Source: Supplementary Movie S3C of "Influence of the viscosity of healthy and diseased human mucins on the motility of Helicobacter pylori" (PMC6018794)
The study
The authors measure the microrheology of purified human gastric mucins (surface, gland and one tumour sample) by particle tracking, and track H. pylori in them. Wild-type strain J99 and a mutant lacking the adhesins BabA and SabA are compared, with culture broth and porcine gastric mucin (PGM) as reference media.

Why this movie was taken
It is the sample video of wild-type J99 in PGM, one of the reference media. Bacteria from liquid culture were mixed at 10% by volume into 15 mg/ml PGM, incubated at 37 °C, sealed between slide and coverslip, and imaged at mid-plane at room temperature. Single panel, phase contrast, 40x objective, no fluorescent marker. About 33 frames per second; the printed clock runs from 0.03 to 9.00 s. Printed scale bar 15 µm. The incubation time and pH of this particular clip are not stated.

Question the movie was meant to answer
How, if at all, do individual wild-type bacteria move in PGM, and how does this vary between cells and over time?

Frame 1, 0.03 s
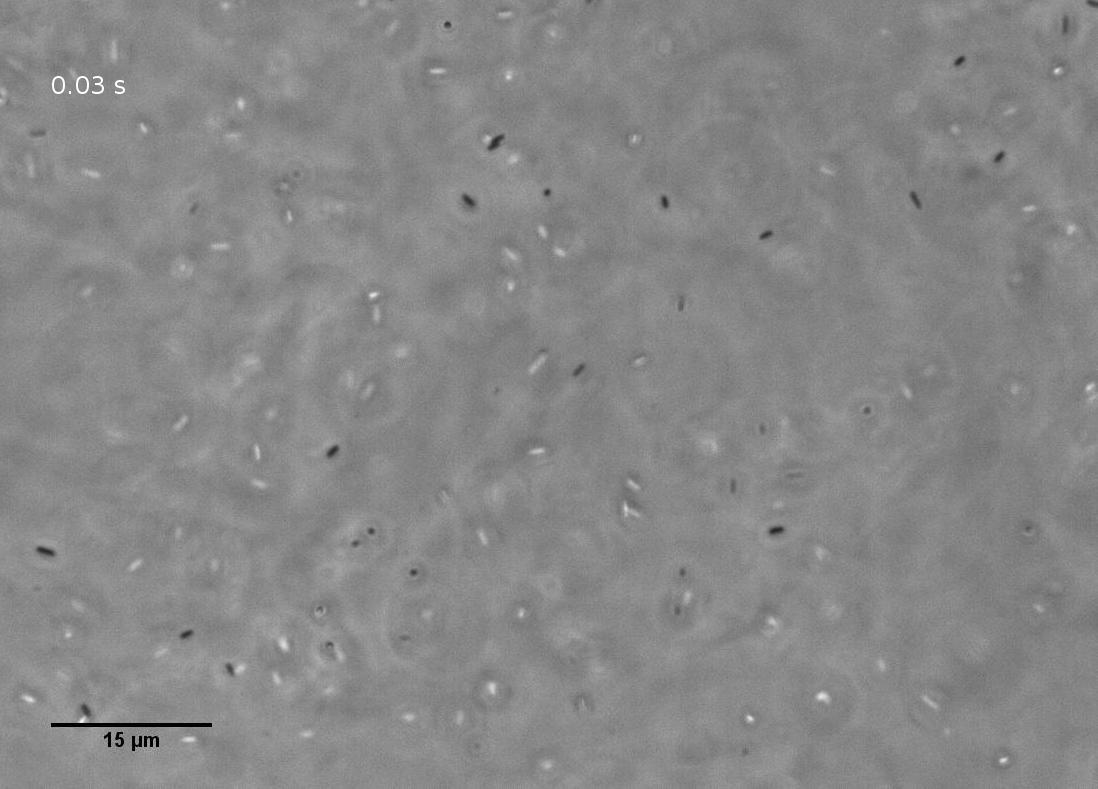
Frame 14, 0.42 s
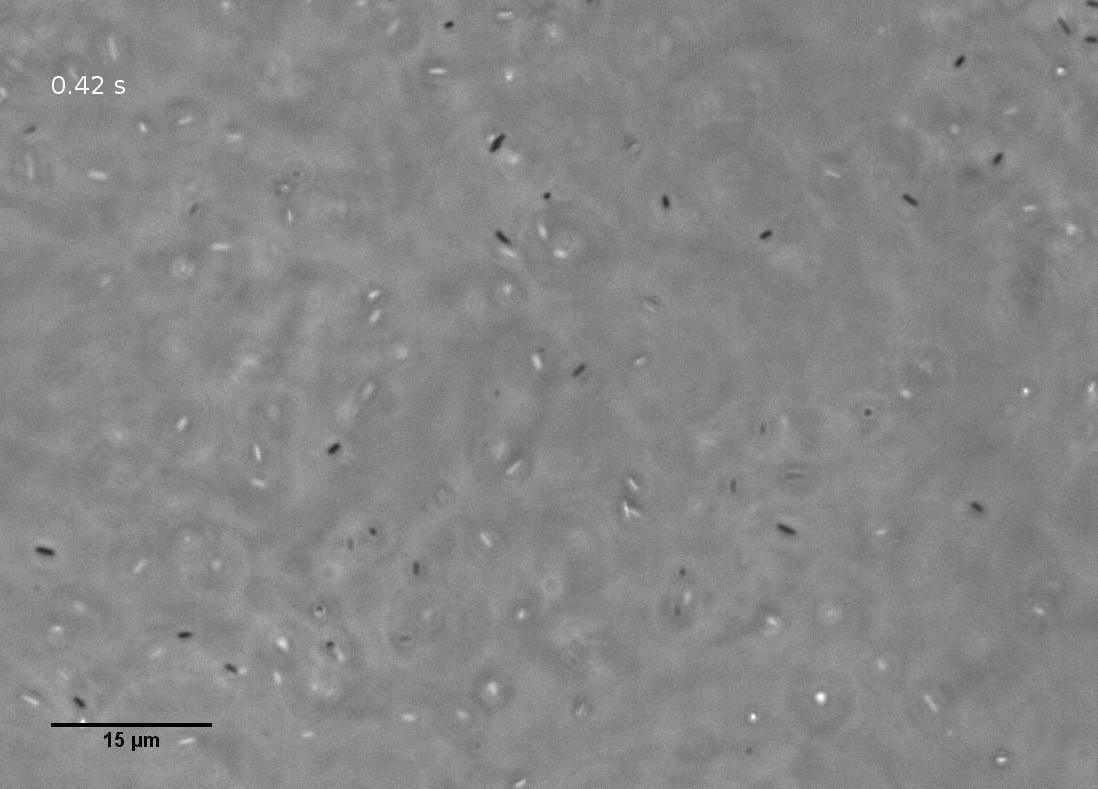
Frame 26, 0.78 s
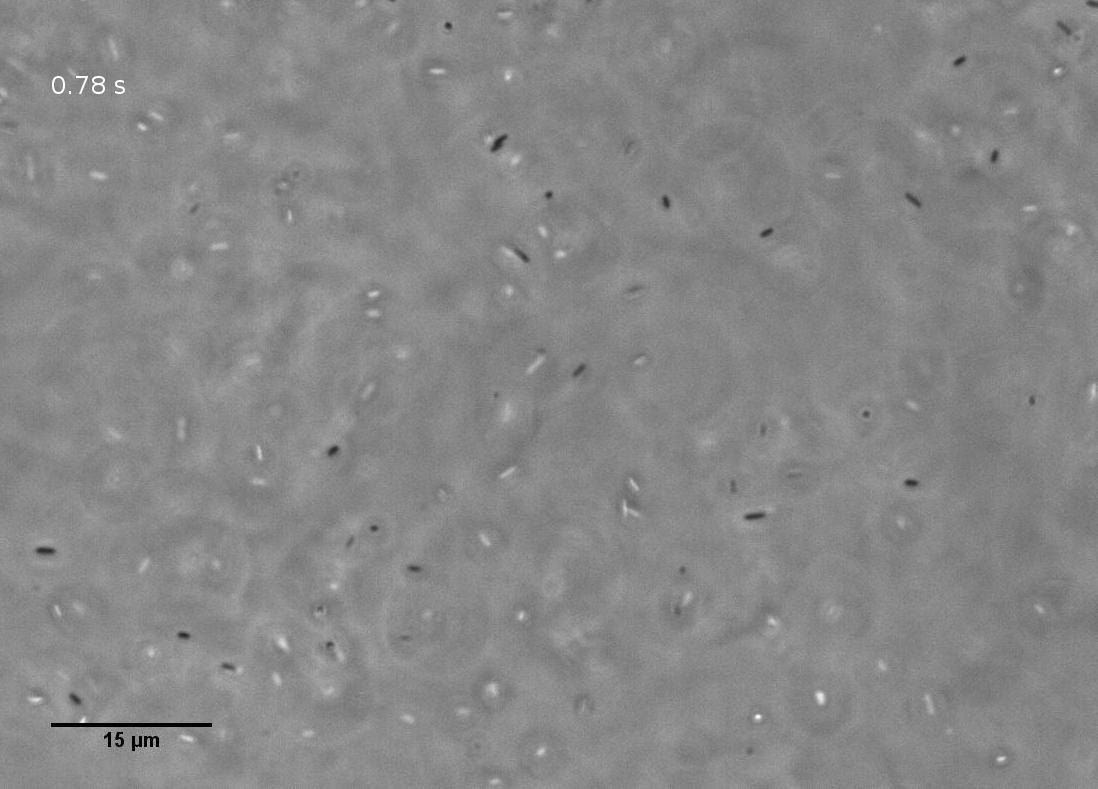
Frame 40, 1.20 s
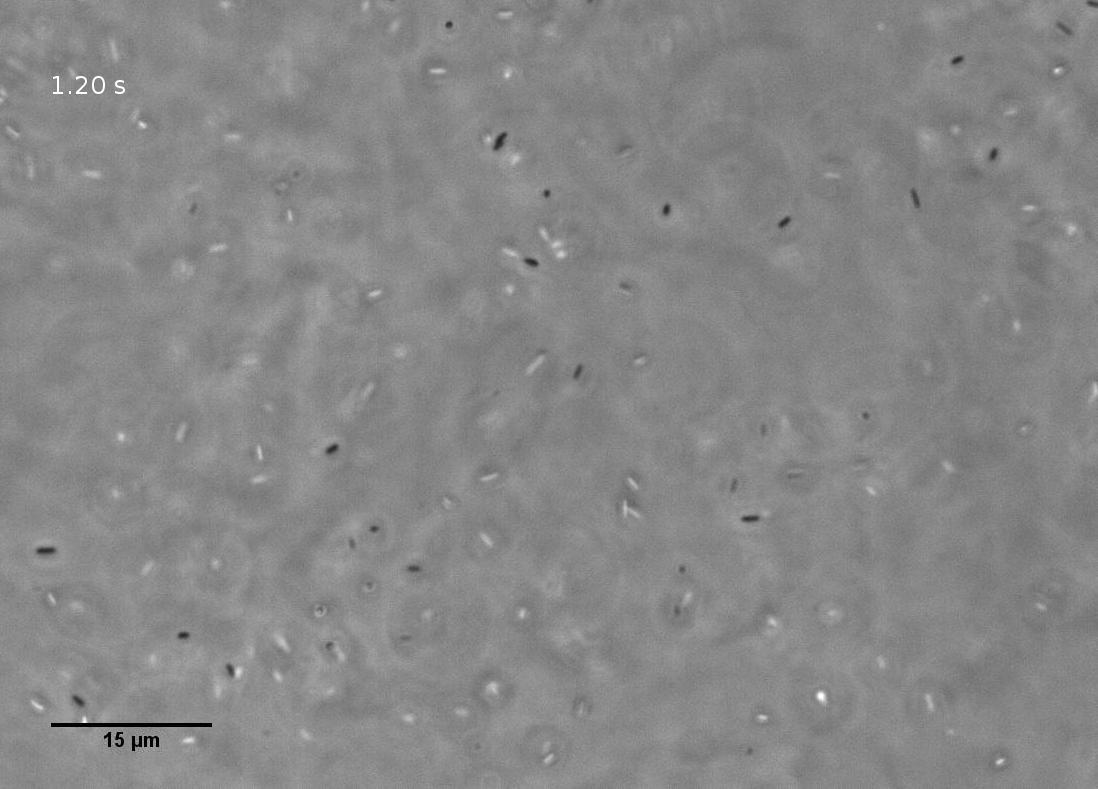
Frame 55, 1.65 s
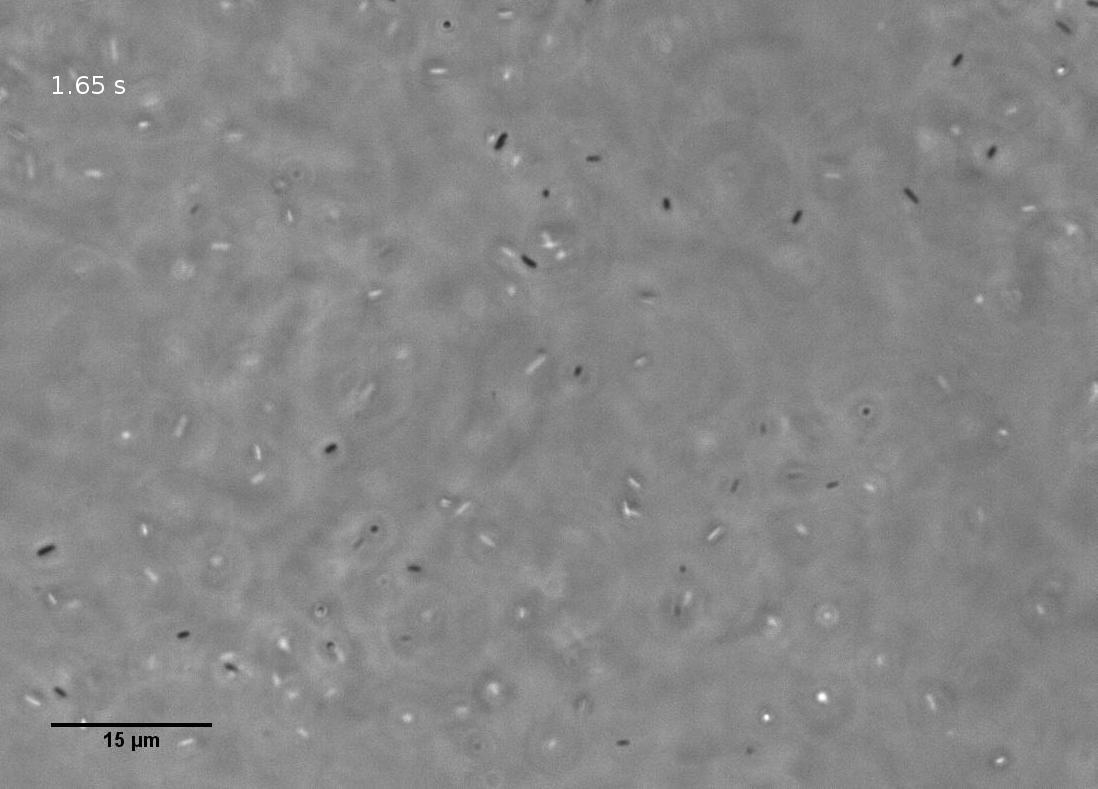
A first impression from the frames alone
A cell that stays put for almost 5 s becomes the fastest swimmer in the clip. The sheets connect the small rod that starts near 4.8 s and the rod that reverses near 5.6 s to a ringed, tipping cell that stayed within about 1 µm of one place from 0.03 to 4.71 s. It then runs at about 15 µm/s, slows, reverses, and covers about 7 µm between 5.64 and 5.91 s, roughly 26 µm/s. It then nearly stops beside another still cell by about 6.3 s. Over half the clip it would have been scored as immotile. Long rest is therefore not evidence of a dead cell or a permanently bound one. The slow change from ringed to dark while resting suggests it was changing depth or tilt, perhaps working itself loose. A late burst could reflect release from a tether, a motor restart, or local softening of mucin.

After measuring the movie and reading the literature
A resting stomach bacterium suddenly swims fast
One Helicobacter pylori cell in pig stomach mucin stayed within about one micrometre for almost five seconds while changing focus, then swam off, reversed and reached about 26 µm/s; three other cells in the clip clearly paused for shorter times and then left.

Said first: the cause of the rest is untested. Flagella, depth and local mucin were not measured, and the broth comparison is too small to show that mucin matters (0 of 72 tracks at a stricter threshold, about 1.2 expected).

What is seen is one cell. The first reader joined a faint ringed cell to a fast rod from still sheets, the step most likely to fail. Dense montages show one object throughout. A bright swimmer comes alongside at frames 49-67 but stays separate and leaves; the dark rod from the right is another cell; when our cell departs at about frame 161 its site is empty.

For 4.8 s it stays within 1.1 µm of its mean position, but not quietly. It tips, creeps 0.9 µm, shifts abruptly near frames 36-41 and changes from ringed to bright to dark. Of five neighbours measured, two kept their contrast and three varied, none from bright to dark, so a shared focus change is unlikely. It then runs at 14-17 µm/s, slows to about 4, reverses by 143-164 degrees, runs at 26 µm/s, crosses focus and slows beside another cell. Another swimmer reaches about 25, so it is among the fastest. The scale bar may understate lengths about 1.7-fold.

Three other cells in the clip clearly rest and leave, making 4 clear cases of 8 candidates inspected, among 234 tracks; they rested for less time, and no such burst was shown. One adhesin-mutant cell in PGM does the same, of 8 inspected and 439 tracks. These are examples, not a rate.

Transient confinement in mucin followed by escape is my best guess, at about 50%. Slow movement along the optical axis is the main rival and probably contributes: the quick change at frames 36-41 counts for it, and the roughly 3 s passage from bright to dark, against a few frames in the run, counts against full-speed vertical swimming. A motor restart or a tether cannot be excluded. The mutant case shows only that BabA and SabA are not required in general.

The claim that several seconds of rest do not prove death or permanent binding holds for this cell. That most immotile cells are merely waiting is not supported by the counts.

In the source text, supplement text and Figs 4 and 5 I found no rests or waiting times; the Fig S5 image was not opened. The same laboratory later described J99 stuck or pore-confined in PGM, and hop-and-trap or swim-stall motion is established in E. coli and V. cholerae. This is a real, ordinary example of a known kind.

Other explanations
1. Movement mainly along the optical axis, so that xy rest is partly a projection (about 25% as main cause; likely a contributor). For: ringed, bright, dark at nearly fixed xy, with one quick change at frames 36-41. Against: bright peak to full dark took about 3 s (frames 48-155), while in the run the same cell flipped contrast in about 4-5 frames. Depth was never calibrated and tilt also changes contrast, so this is qualitative.
2. Motor off, then restarted (about 15%). For: abrupt start. Against: movement during rest. Not testable here.
3. Tether release (about 6%). A BabA/SabA tether is not needed for rest-then-run, since 1 mutant cell in PGM does it; but 1 cell in another strain cannot exclude it for this cell. Flagellar or non-specific tethering is open and overlaps with confinement.
4. A different cell entered (under 2%): tested and rejected.
5. Dislodged by the passing swimmer (under 3%): it left about 95 frames before departure.
6. Local softening of mucin: not measured.

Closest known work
Nearest in kind: PMC6502825 (opened, passages): E. coli in 3D porous medium, confined to about 1 µm for up to about 40 s while reorienting, then hopping. Same pattern; differs in species and medium.
Nearest in organism: PMC10673263 (opened, passages): same laboratory, J99 in PGM, cells stuck and rotating, held at a point, or confined in gel pores. Same strain and medium; release into fast swimming not described in the passages read.
PMC13554207 (opened, passages): V. cholerae in hydrogel, swim-stall motion, stalls averaging about 1.3 s, escape linked to turning.
PMC8478464 and PMC10058440 (opened, passages): V. cholerae in mucin solution; Helicobacter motility review with cells stuck in gel.
PMC12205082 (abstract opening only): P. putida in agar, intermittent runs with trapping.
Not opened: Martinez et al. 2016 (PMC4857613), the tracking method paper, which may mention pauses.
Left as new: only a directly visible H. pylori example in PGM.

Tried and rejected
Identity swap with the neighbouring swimmer or the rod entering from the right (rejected). Stage drift (rejected). Shared focus change (unlikely: two of five neighbours steady, none bright to dark; three did vary). Repeated frames: none seen, differences 3.19-3.27. Unique fastest swimmer: margin too thin. Rate or waiting-time distribution: not claimed, because of mislinks. Broth as proof of mucin dependence: withdrawn; stricter threshold, too few tracks. Dark-spot tracker: unreliable before frame 60 and after 195, so a signed-contrast energy tracker was used for the rest and images for the end. A check gave no output and was redone as; in a check movies E and A did not finish, and only A was rerun. My share of tracks moving over 3 µm (47 of 234, 20%) is below the paper's 46% motile; criteria differ and many of my tracks are out of focus.

